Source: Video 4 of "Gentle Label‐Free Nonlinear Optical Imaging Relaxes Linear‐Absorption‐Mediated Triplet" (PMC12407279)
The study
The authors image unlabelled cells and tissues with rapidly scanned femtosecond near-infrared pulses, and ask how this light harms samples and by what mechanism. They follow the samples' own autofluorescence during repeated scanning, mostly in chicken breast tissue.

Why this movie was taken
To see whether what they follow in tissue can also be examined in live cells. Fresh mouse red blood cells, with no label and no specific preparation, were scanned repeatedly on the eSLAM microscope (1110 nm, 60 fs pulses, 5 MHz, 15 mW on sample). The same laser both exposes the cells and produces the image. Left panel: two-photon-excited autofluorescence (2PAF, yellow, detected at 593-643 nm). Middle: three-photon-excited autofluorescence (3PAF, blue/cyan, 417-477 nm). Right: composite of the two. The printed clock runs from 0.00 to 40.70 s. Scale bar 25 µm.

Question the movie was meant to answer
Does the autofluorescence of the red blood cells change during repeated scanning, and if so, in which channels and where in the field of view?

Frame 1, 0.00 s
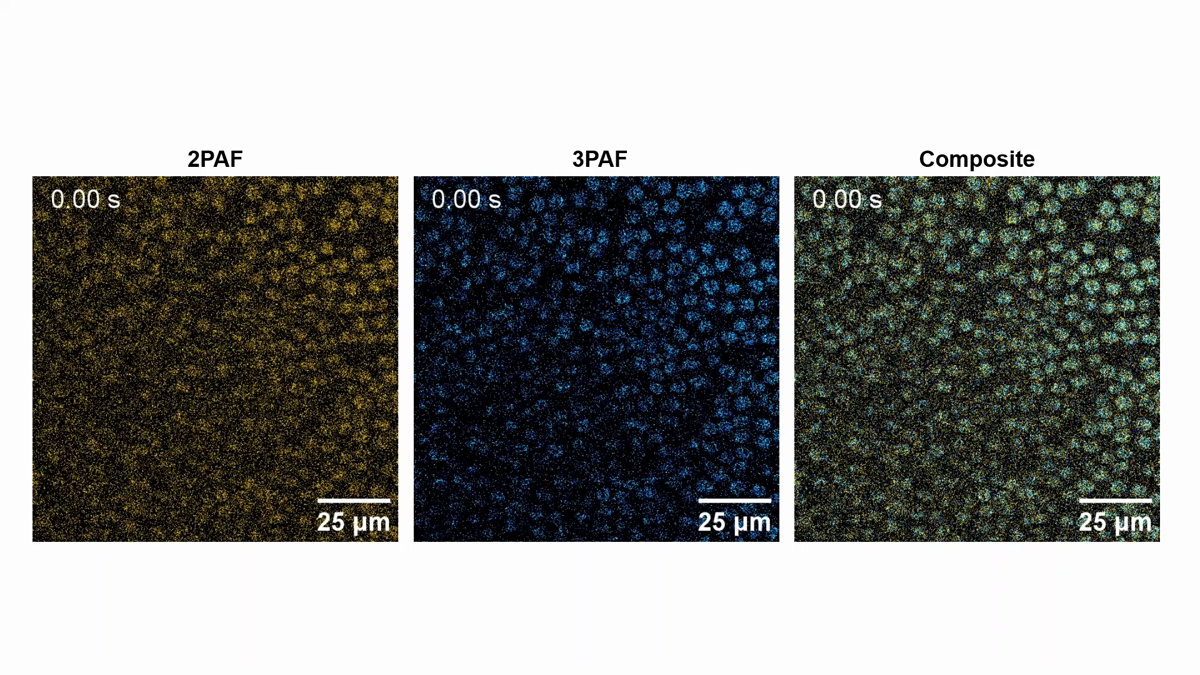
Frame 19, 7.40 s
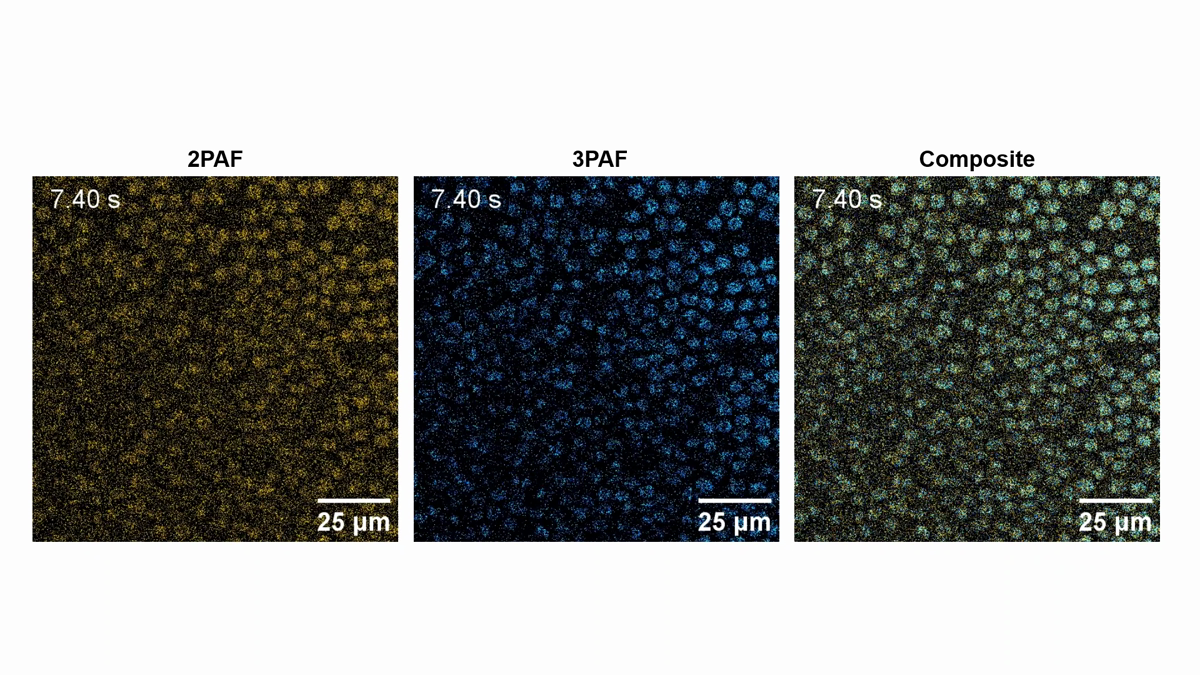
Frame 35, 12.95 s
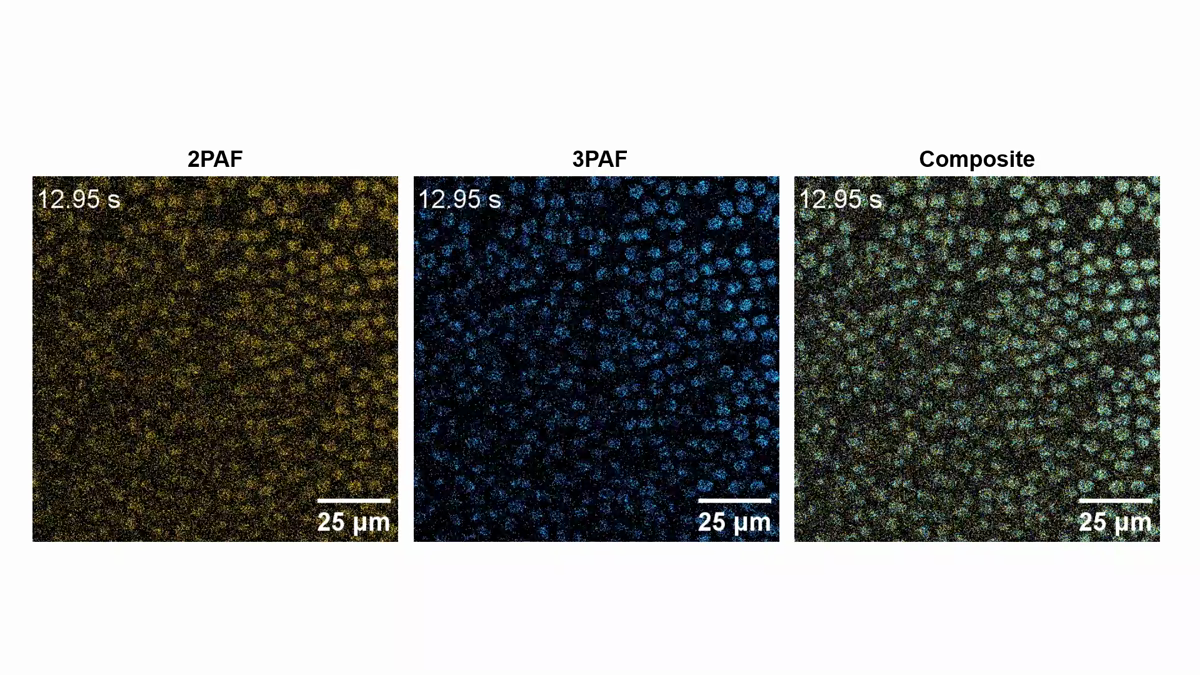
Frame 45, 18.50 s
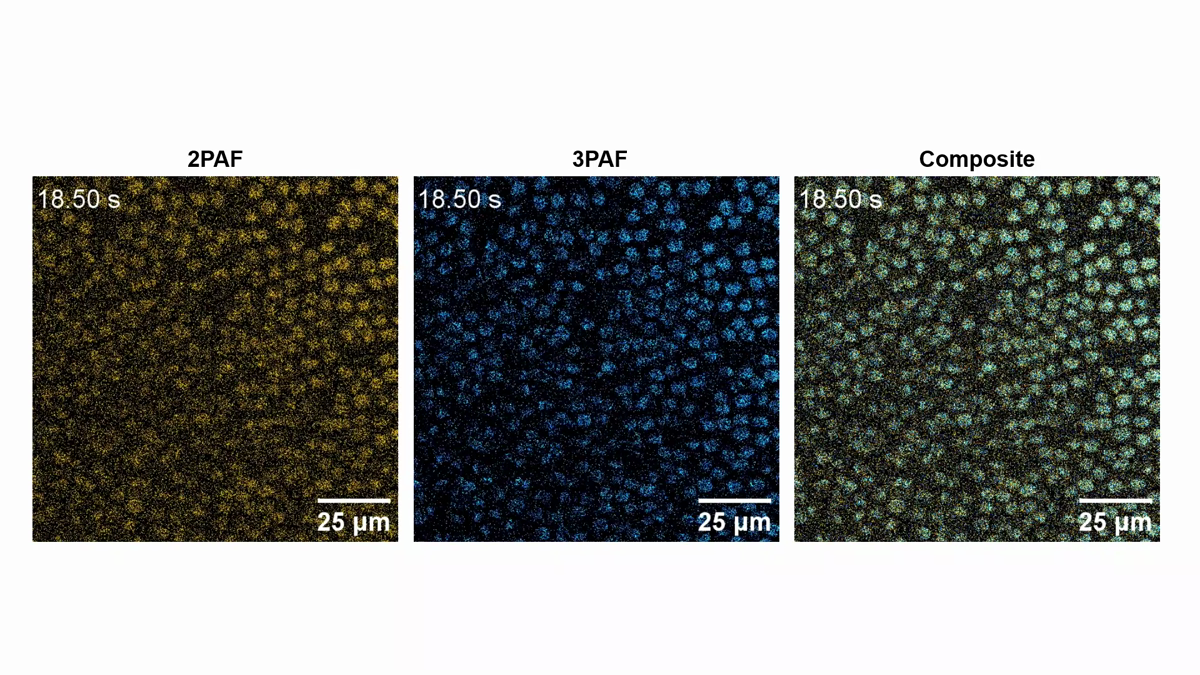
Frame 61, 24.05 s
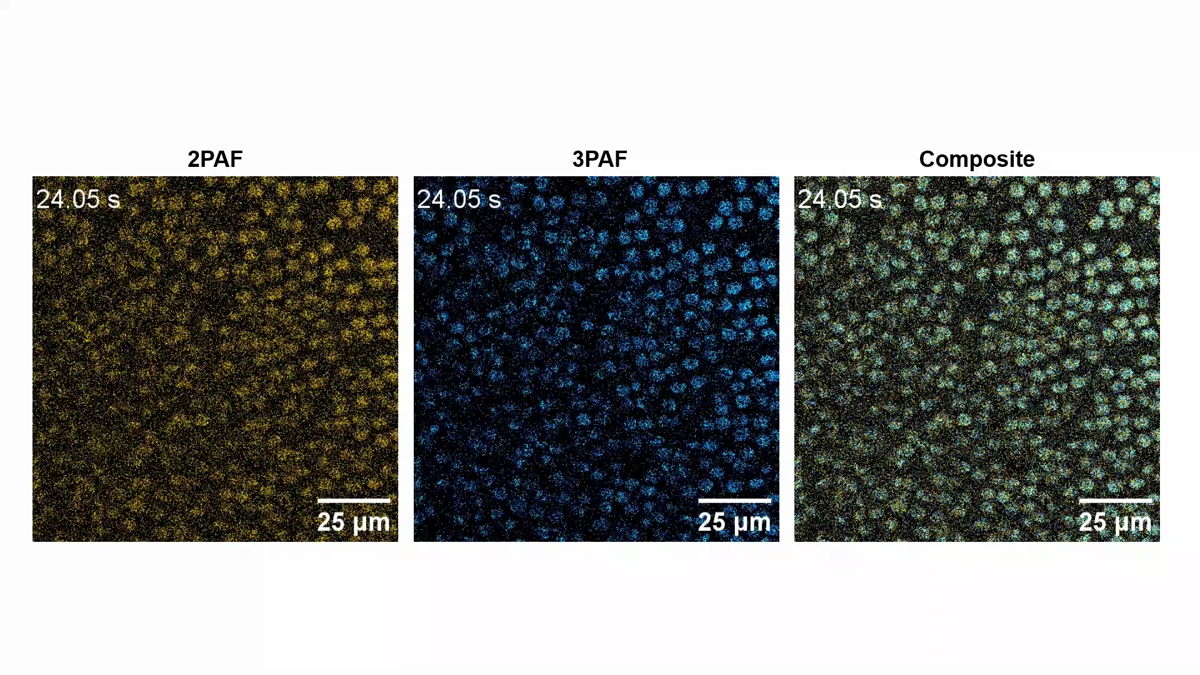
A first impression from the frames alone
Unlabelled red cells brighten in both autofluorescence bands together, without visible bleaching or a plateau. Seen: discs are brighter at 40.70 s than at 0.00 s in both channels. The notes put the rise at about a third on the display scale, and the last scan is the brightest. Established: haem normally quenches fluorescence, and light-induced fluorescent haemoglobin products are known from other work cited in the notes. Inference: a broadly emitting haem or haemoglobin product builds up with dose inside intact cells. Loss of haem quenching, which would unmask an existing fluorophore, could also lift both bands and was not considered in the notes. A rise in NADH alone would not explain 2PAF.

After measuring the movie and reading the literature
Laser scanning makes unlabelled red cells glow brighter
During 41 seconds of repeated laser scanning, 202 of 206 tracked unstained mouse red blood cells grew brighter in both a yellow and a blue fluorescence band, which is the effect the authors made the movie to show and had already been described in rabbit red cells.

Red blood cells fluoresce weakly because haem quenches light. Here the imaging laser also exposes the cells, and the question is whether they change. In this one field they do: of 206 mouse red cells followed through all 23 scans, 202 end brighter in both bands, by about 47% in the yellow two-photon band and 38% in the blue three-photon band. The same count made on early scans gives only 117 and 139 of 206, so it is not automatic. Gaps between cells, the scale bar and the margin hardly change.

What cannot be tested comes next. The movie has no unscanned or low-power cells, no harmonic reference and no lifetimes, so that light is the cause is inferred (about 85%), and the molecule is open.

I could test two artefacts. A drifting laser should raise the three-photon band most, by about 78%; it rose 38%. Focus is mixed. In the left half the image sharpened, so cells settling into focus may contribute there. In the right half it grew less sharp, yet 116 of 116 cells still brightened in both bands. Focus is therefore not the whole story. Other measurements against a clean reading: a 3% early dip in the yellow panel mean, a mid-movie dip that matches video compression, and larger fractional gains in the blue band where cells began dim. I would not interpret the curve's shape beyond a rise with no end plateau.

Other samples show the trend is not an instrument habit: chicken breast brightens massively, while hamster cells and kidney fade slightly overall as spots flare.

The first reader's mechanism, a haem product or loss of quenching, is plausible but untested. Lifetime would help: native red cells were measured near 100 ps, and laser-made fluorescence in chicken breast near 1.5 ns, but I found no red-cell value in the source. The authors favour an oxidised lipid-protein product in muscle.

The observation itself is the movie's stated purpose. The paper says it confirms homogeneous hyper-fluorescence in live red cells, tracing it to earlier photo-enhancement in rabbit red cells. Figures 2 and 3 show no red cells, so only per-cell numbers are added. One loose end, the yellow band growing slightly faster than the blue, holds in just 131 of 206 cells. The finding is real and ordinary within its source.

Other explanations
1) Focus drift or cells settling: whole-field sharpness rises slightly (0.126 to 0.149), driven by the left half, and dim regions gain fractionally more in 3PAF; excluded as sole cause by the right half, where sharpness fell yet 116 of 116 cells brightened. The sharpness measure responds to deliberate blur (1 px lowers it 0.149 to 0.113) but is noisy scan to scan; my earlier cell-width test did not respond. Main cause about 8%. 2) Laser power or detector drift: order ratio and flat background argue against; about 3%. 3) Codec or display: explains the mid-movie dip and background bump, not the end-to-end rise; about 2%. 4) Loss of haem quenching: could lift both bands; untested. 5) Loss of Soret reabsorption could lift 417-477 nm but haem absorbs little at 593-643 nm, so it does not explain 2PAF (established spectra, inference). 6) NADH alone does not explain 2PAF.

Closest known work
Nearest opened: PMC12407279 (the source), same movie and same conclusion; what is left is only the per-cell numbers. Pestov et al. 2010, J. Opt. 12:084006 (no PMC id, not opened, known via Table S4): rabbit red cells brighten under 810 nm scanning; differs in species, wavelength, slow scan and larger gain. PMC4208781 (passages opened): rising autofluorescence as a photodamage marker in brain and glioma cells; not red cells. PMC5430894 (passages opened): baseline two-photon red-cell fluorescence, about 100 ps; no light-induced rise in passages read. PMC9879988 (passages opened): haemoglobin-resonant THG/TSFG of red cells; not fluorescence growth. PMC10939229 (opening passages only): same group's instrument with photodamage monitoring.

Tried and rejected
Kinetic reading (lag, acceleration, mid-movie dip): rejected, the dip coincides with codec smoothing. Cell-width focus test: rejected, insensitive to blur, replaced by a two-band cross-spectrum that responds to blur. Late-arriving cells as low-dose control: weak, n=18 with detection bias. Ten literature searches returned no open paper on a light-made fluorescent haemoglobin product; coverage of older optics journals is poor, so this says little.

